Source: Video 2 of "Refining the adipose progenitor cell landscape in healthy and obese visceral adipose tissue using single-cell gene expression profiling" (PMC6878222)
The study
The authors use single-cell RNA sequencing to sort adipose progenitor cells from mouse epididymal (visceral) fat into clusters, isolate the clusters by flow cytometry with surface markers, and compare their behaviour in culture.

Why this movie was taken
It is one of five matching movies, one per isolated cluster. These are cluster 2 cells (CD55 low, CD9 low-mid, CD81 low) from adult male FVB mice, grown to full confluence in a 96-well plate, then switched to differentiation medium with insulin and rosiglitazone. Grey is the transmitted-light image; red is BODIPY 558/568 C12, a lipid stain kept in the medium. Imaged in an IncuCyte ZOOM; single panel, field 1.70 x 1.27 mm, scale bar 300 µm. The printed clock gives time after induction, from day 0, 0:00 to day 6, 9:26, in 44 frames (about 3.6 h apart if evenly spaced). The diet of the donor mice is not stated for this movie.

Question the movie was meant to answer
Do cells of this cluster accumulate lipid after adipocyte differentiation is induced, and if so when, where and in how many cells?

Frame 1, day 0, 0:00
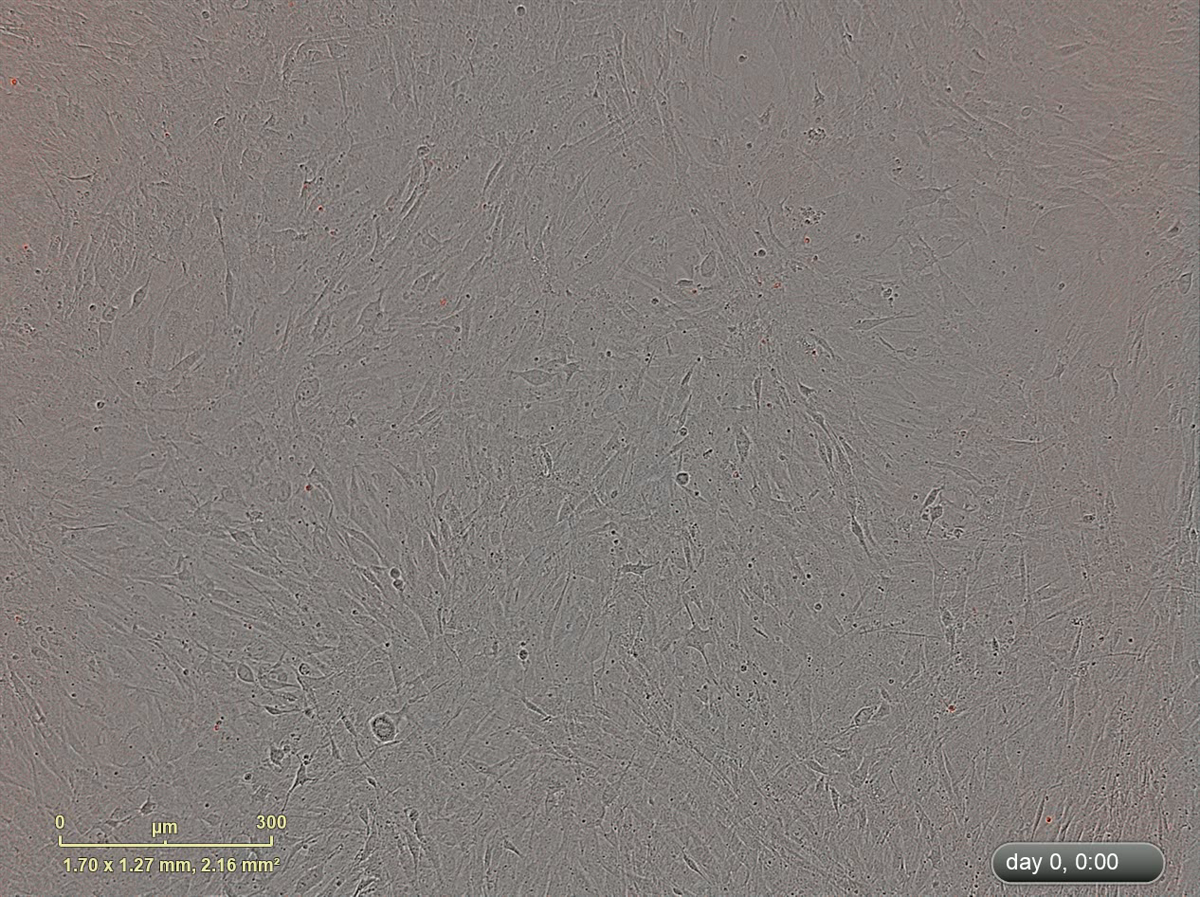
The culture is a confluent sheet of adipose progenitors from the visceral fat of adult mice, sorted as cluster 2 (CD55 low, CD9 low-mid, CD81 low) and now switched to insulin and rosiglitazone. In other adipogenic cultures, rosiglitazone activates PPARγ, which with C/EBPα turns on genes for fatty-acid uptake, triglyceride synthesis and droplet coating, while insulin drives glucose uptake and lipogenesis and restrains lipolysis. Committed cells then typically round up and fill with droplets. BODIPY C12 is a fatty-acid analogue, so its signal reports lipid that cells have taken up and stored, not PPARγ activity itself. The movie tests whether this cluster makes that conversion, how soon, and in what fraction of cells.

At time zero the cells are still undifferentiated and fibroblast-like: long, thin spindles lie side by side in locally aligned swirls, with a few more refractile, angular or rounded cells on or among them. No cell shows a cluster of stained droplets. BODIPY marks only scattered specks, probably debris, dead cells or dye aggregates, though a few could be small pre-existing lipid stores; the diffuse haze toward the field edges looks like uneven background rather than lipid. The sheet therefore gives a nearly lipid-free baseline.

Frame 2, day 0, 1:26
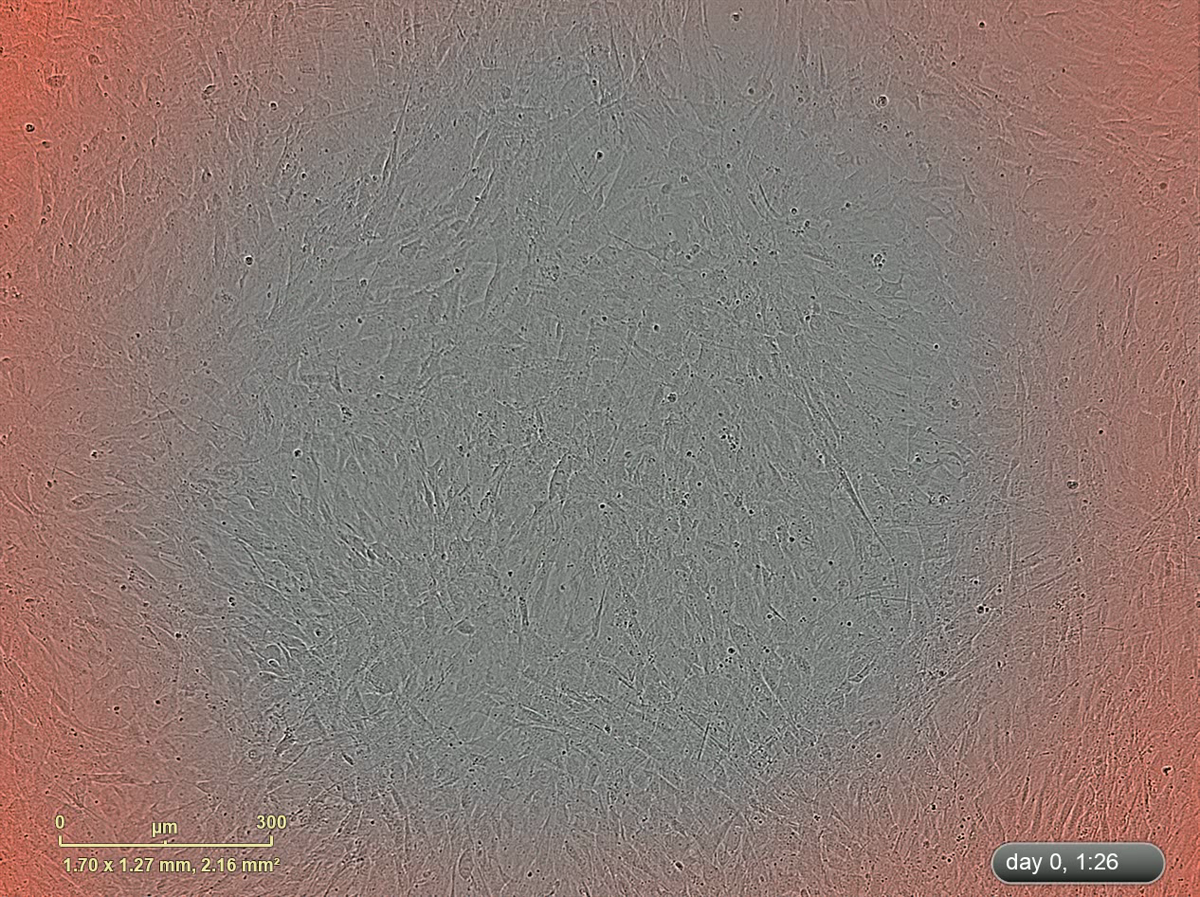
The cluster 2 cells have not visibly begun storing lipid. They remain a confluent sheet of thin, aligned spindles, and none has rounded up or shows stained droplets. The strong BODIPY haze at the field's periphery ignores cell outlines and leaves the centre clear, so it is most likely free dye in the medium combined with uneven illumination, not uptake by peripheral cells.

Under 1.5 hours is too early for fat storage. In other adipogenic cultures, insulin signalling and the first PPARγ-driven transcription start within hours, but enough uptake, triglyceride-synthesis and droplet-coat proteins to fill a cell usually takes a day or more. That programme may be starting here, but nothing in the frame reports it.

The same cells are still in view: the sheet has shifted as a whole by about 50 µm, and its spindles and many small dark bodies can be matched. At least some bodies that carried stained specks are still there, so the specks have lost contrast, probably because the dye background or its display changed, and were not simply washed away. Several refractile, rounded or angular cells are missing from their places; they may have flattened, crawled off or detached.

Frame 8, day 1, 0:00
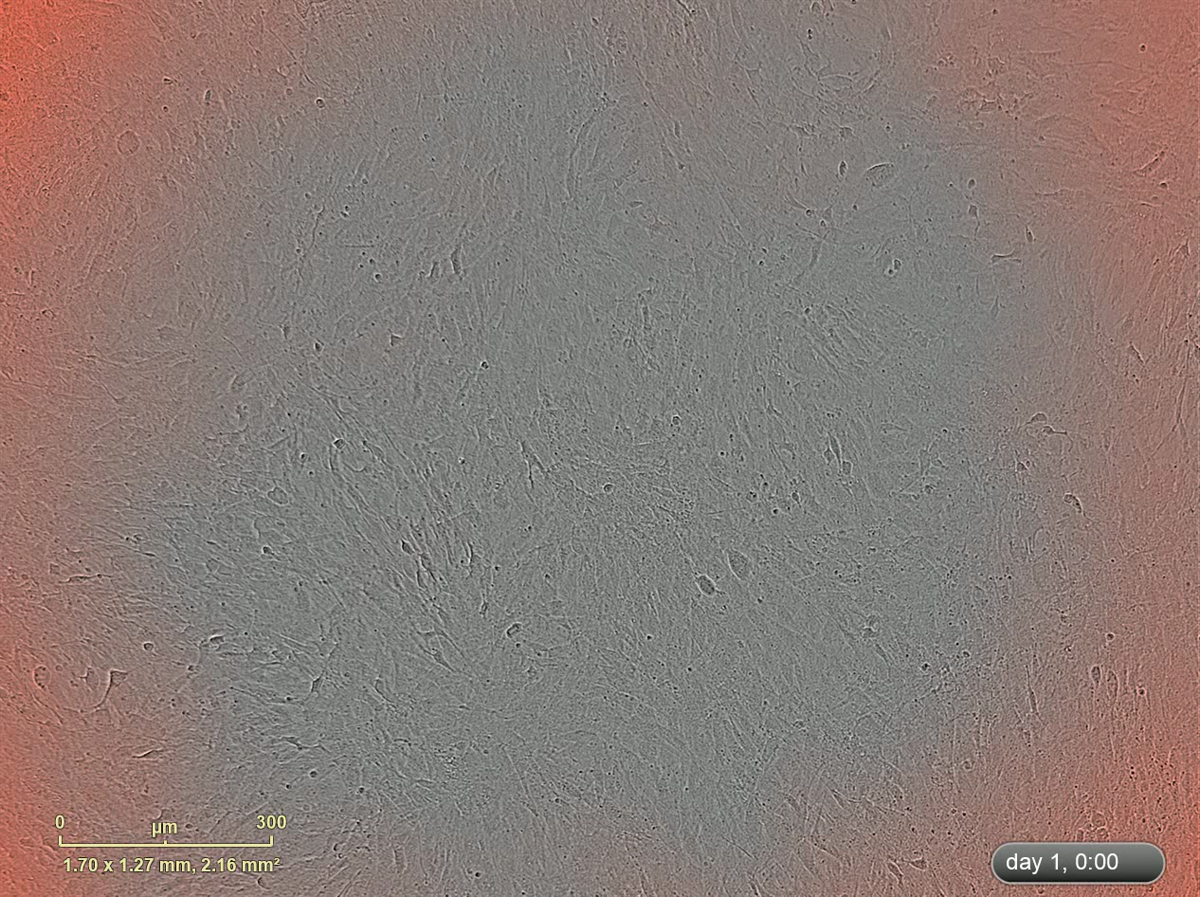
Nearly a day into induction, the cluster 2 cells still store no visible lipid. The sheet stays confluent and spindle-shaped, and no cell carries the punctate BODIPY clusters that droplets would give. The peripheral haze keeps roughly the same broad shape while cells shift beneath it, which supports background rather than uptake. This fits a lag in which PPARγ-driven genes are probably being switched on before storage begins, but the frames cannot distinguish that from cells that have not responded.

The sheet is not static. Darker-edged, angular cells turn up in different places over the hours, suggesting that some cells crawl over or through the layer. A few broad, oval cells now stand out among the spindles. They could be early rounding, cells near division or a different cell type; without BODIPY signal, they are not evidence of adipocyte conversion. The return of angular cells suggests that at least some of those missing in the first hours had flattened or crawled rather than detached.

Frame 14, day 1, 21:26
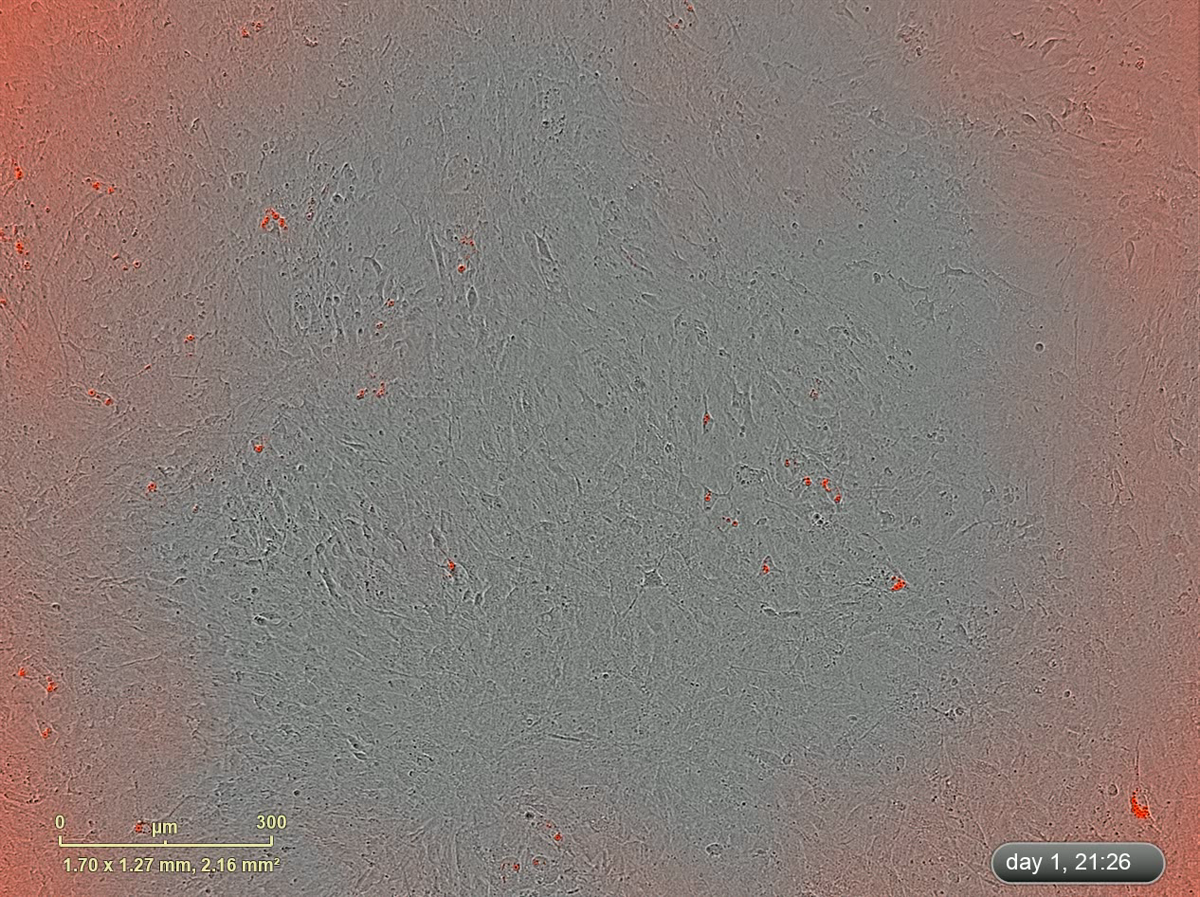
Cluster 2 cells have begun to store lipid, ending the lag, but only a small minority have done so. The first clear case is a cell near the lower right edge of the field: BODIPY puncta appear in it by about day 1, 9:26, then grow into a dense crescent, probably droplets packed beside the nucleus. Other cells follow from about 13:26, and by 21:26 roughly two dozen small clusters are scattered through the sheet. Persistence and growth in the same cell favour droplets over debris or dye aggregates.

Their staggered, scattered onset shows that cells start storing individually, but it does not show when each committed. In OP9 preadipocytes, single cells do cross a PPARγ threshold at different times, about 32 hours after induction on average (PMC9721491). In 3T3-L1 cultures, however, lipid-poor cells also express PPARγ and aP2, and differences in insulin signalling decide which cells fill (PMC2663816). Either could apply here, and faint early droplets may fall below detection. Most loaded cells remain small and angular or spindle-like within an otherwise fibroblast-like sheet, so here storage begins before obvious rounding.

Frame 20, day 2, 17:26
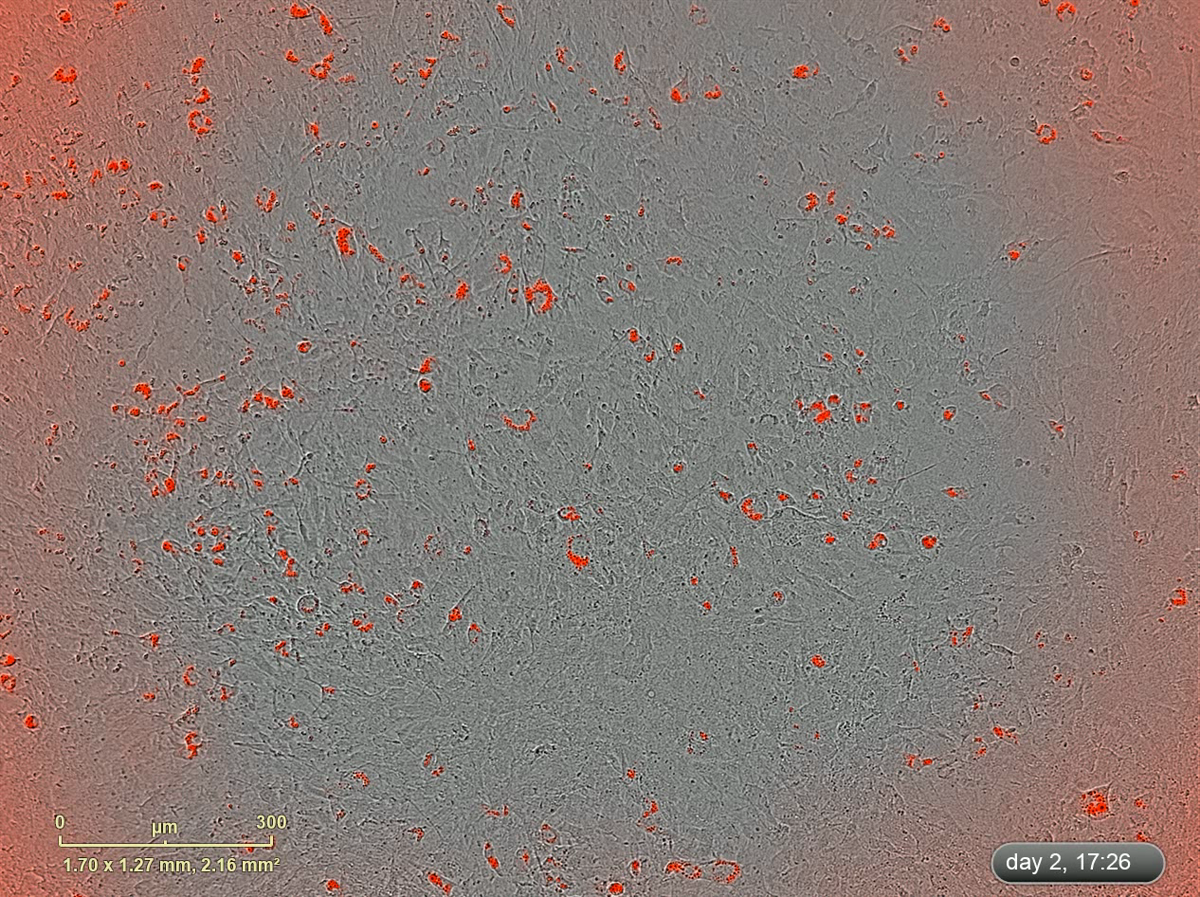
Cluster 2 cells are now entering lipid storage in large numbers, while earlier starters keep filling. The roughly two dozen stained clusters have become about 230. The increase is modest until about day 2, 5:26, when there are about 70, then much faster from 9:26 onward. This timing probably reflects many cells reaching working levels of uptake, triglyceride-synthesis and droplet-coat proteins together, with PPARγ and C/EBPα reinforcing each other, as known from other adipogenic cultures. Easier detection of growing droplets could exaggerate the surge.

One early cell left of centre goes from scattered puncta to a dense crescent while moving about 150 µm in under five hours, far more than the sheet around it, so droplet loading does not immediately stop migration. Other cells carry rings or arcs of droplets around an unstained centre, probably the nucleus, and some now look compact and rounded.

Loaded cells are densest in patches on the left side, perhaps through local crowding, shared signals or uneven seeding. Many spindles between them remain unstained, so conversion is still partial.

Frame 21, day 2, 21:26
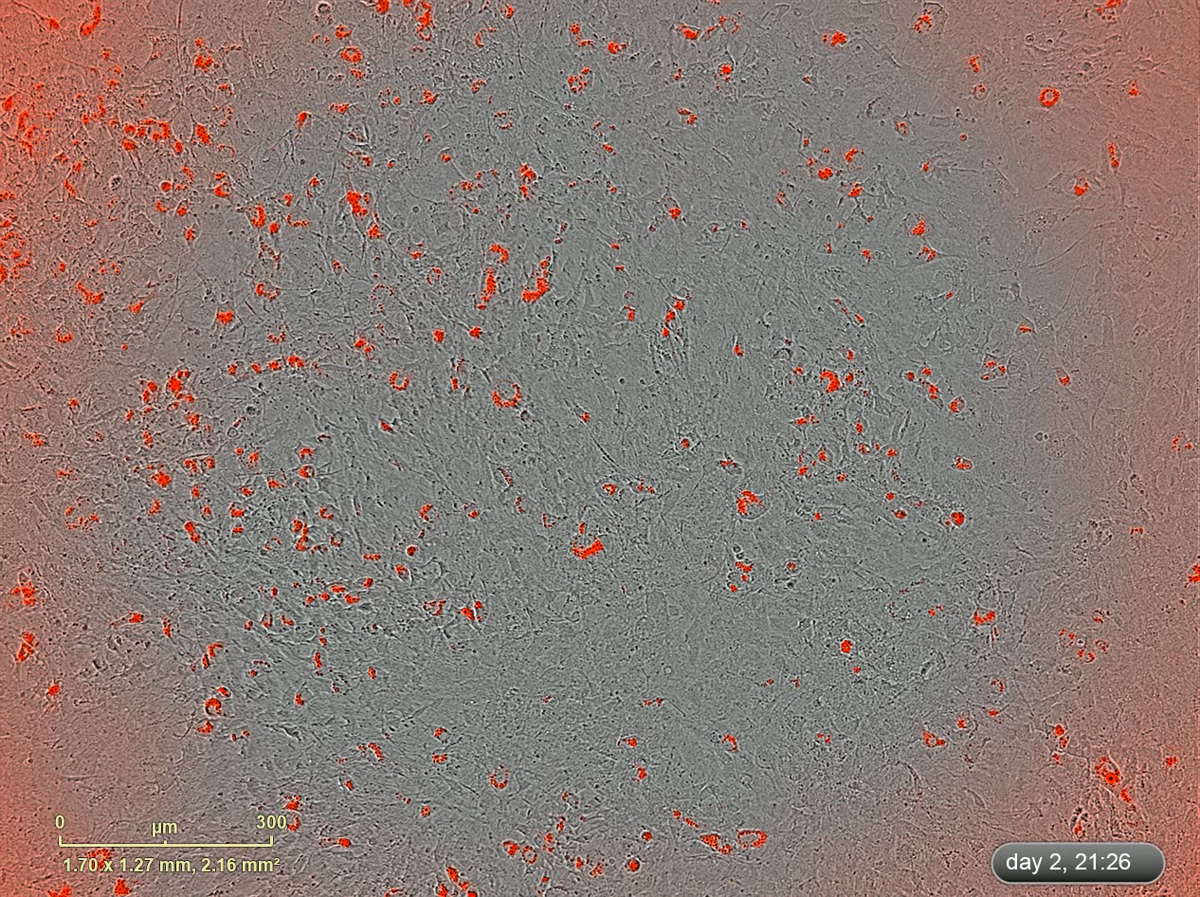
Cluster 2 cells keep filling, and the number of stained clusters rises by about a fifth over these four hours, after rising by about half in the four before. Their total stained area nevertheless grows by as much as in the preceding interval, so filling of cells already storing is an important part of the gain. Clusters already present at the left are denser, and several cells now carry distinct chains or near-complete rings of droplets around an unstained centre. This fits continued fatty-acid uptake and triglyceride synthesis adding to droplets around the nucleus, with insulin probably restraining lipolysis, though BODIPY cannot separate synthesis from reduced breakdown. The droplets remain many and small, so these cells are multilocular and have not yet formed one large droplet.

Many loaded cells share a displacement of about 40 µm up and to the right, so field repositioning or sheet drift explains part of their movement and brings some stained cells into view. Spacing between some neighbours also changes, suggesting local rearrangement. Between them, much of the sheet remains spindle-shaped and unstained, so conversion is still partial.

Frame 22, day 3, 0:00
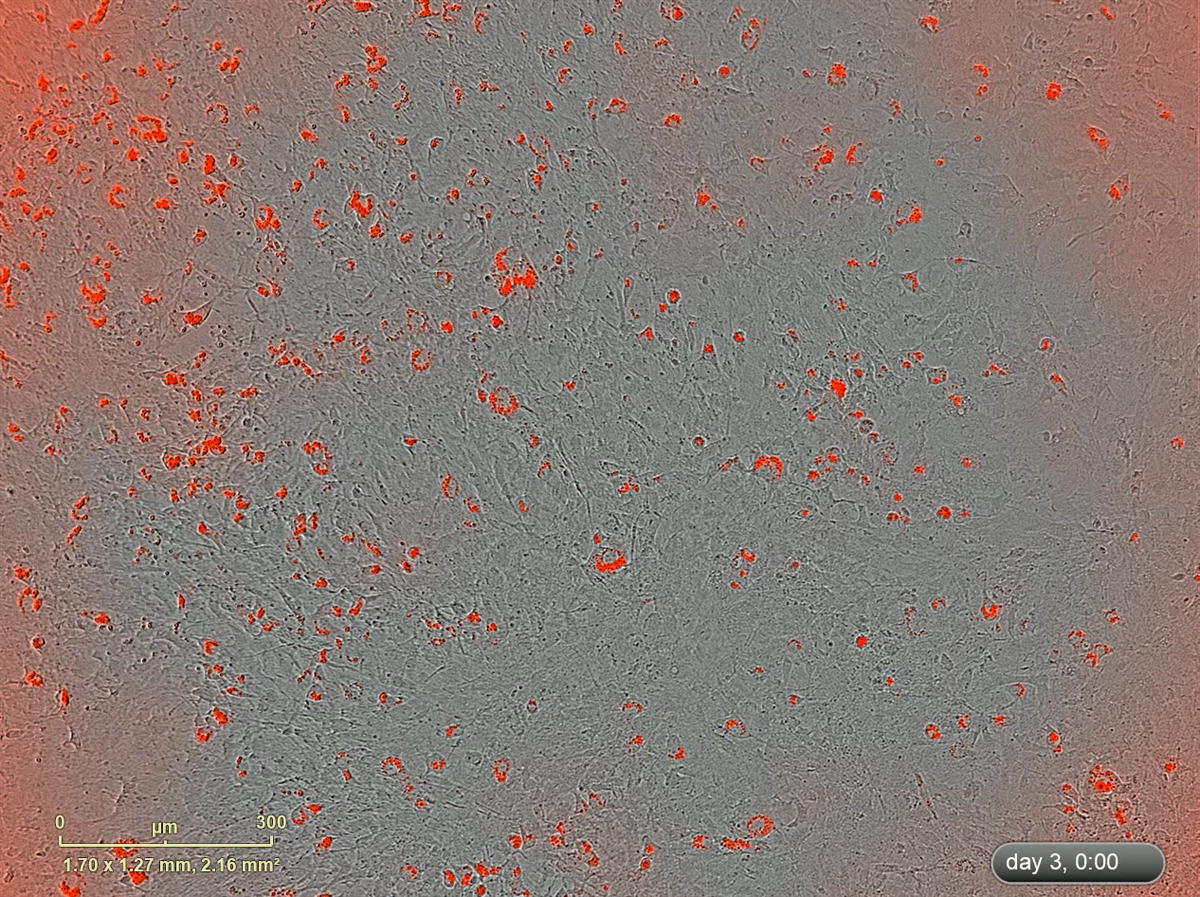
Cluster 2 cells go on joining the lipid-storing population as fast as before: in two and a half hours the stained clusters rise from about 280 to 320, across the whole field. Cells already loaded also rearrange their droplets. One large cell left of centre, which carried an open arc of droplets, now has a nearly closed ring around its unstained centre, probably the nucleus. Droplets may be forming in more of the perinuclear cytoplasm, or existing ones may be redistributing, perhaps along microtubules. They remain small and separate, so the cells are still multilocular.

Lipid-bearing cells also move relative to one another. Just above that ring cell, several heavily loaded cells that were spaced apart now form a tight group, while nearby rings shift in different directions. A uniform field shift cannot explain this; the cells may crawl, or tension in the sheet could carry them passively. Many spindles remain unstained, so conversion is still partial.

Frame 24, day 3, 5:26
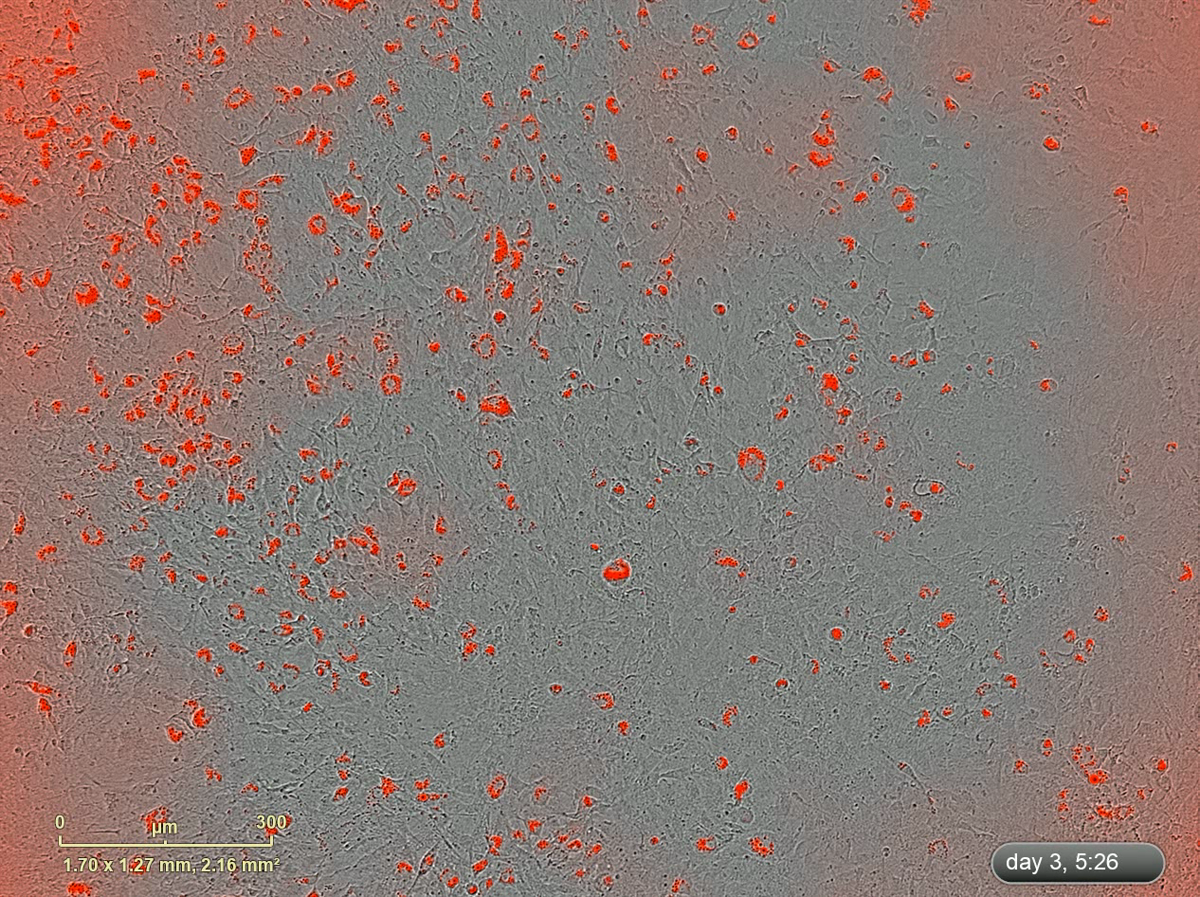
Several cluster 2 cells are now contracting into compact, lipid-packed bodies while others keep spreading droplets around the nucleus. Two well-loaded cells show it clearly. The cell left of centre with the nearly closed droplet ring narrows and then condenses into a dense mass with little unstained centre left. Another near the middle of the sheet goes from a broad crescent through an elongated ring to a rounded, bright-edged body. Loss of stress fibres and adhesions as adipocytes mature, known from other cultures, could cause this, but rounding for division, or loosening before detachment or death, would look similar. Tighter packing could also intensify BODIPY signal without new lipid.

Elsewhere, open rings persist and some appear more complete, so storage is still mostly multilocular and cells are out of step. The tight group noted earlier has stretched and loosened, so that contact was not stable. Recruitment continues steadily, with stained clusters up by nearly a fifth in about five and a half hours, to roughly 380, yet many spindles remain unstained.

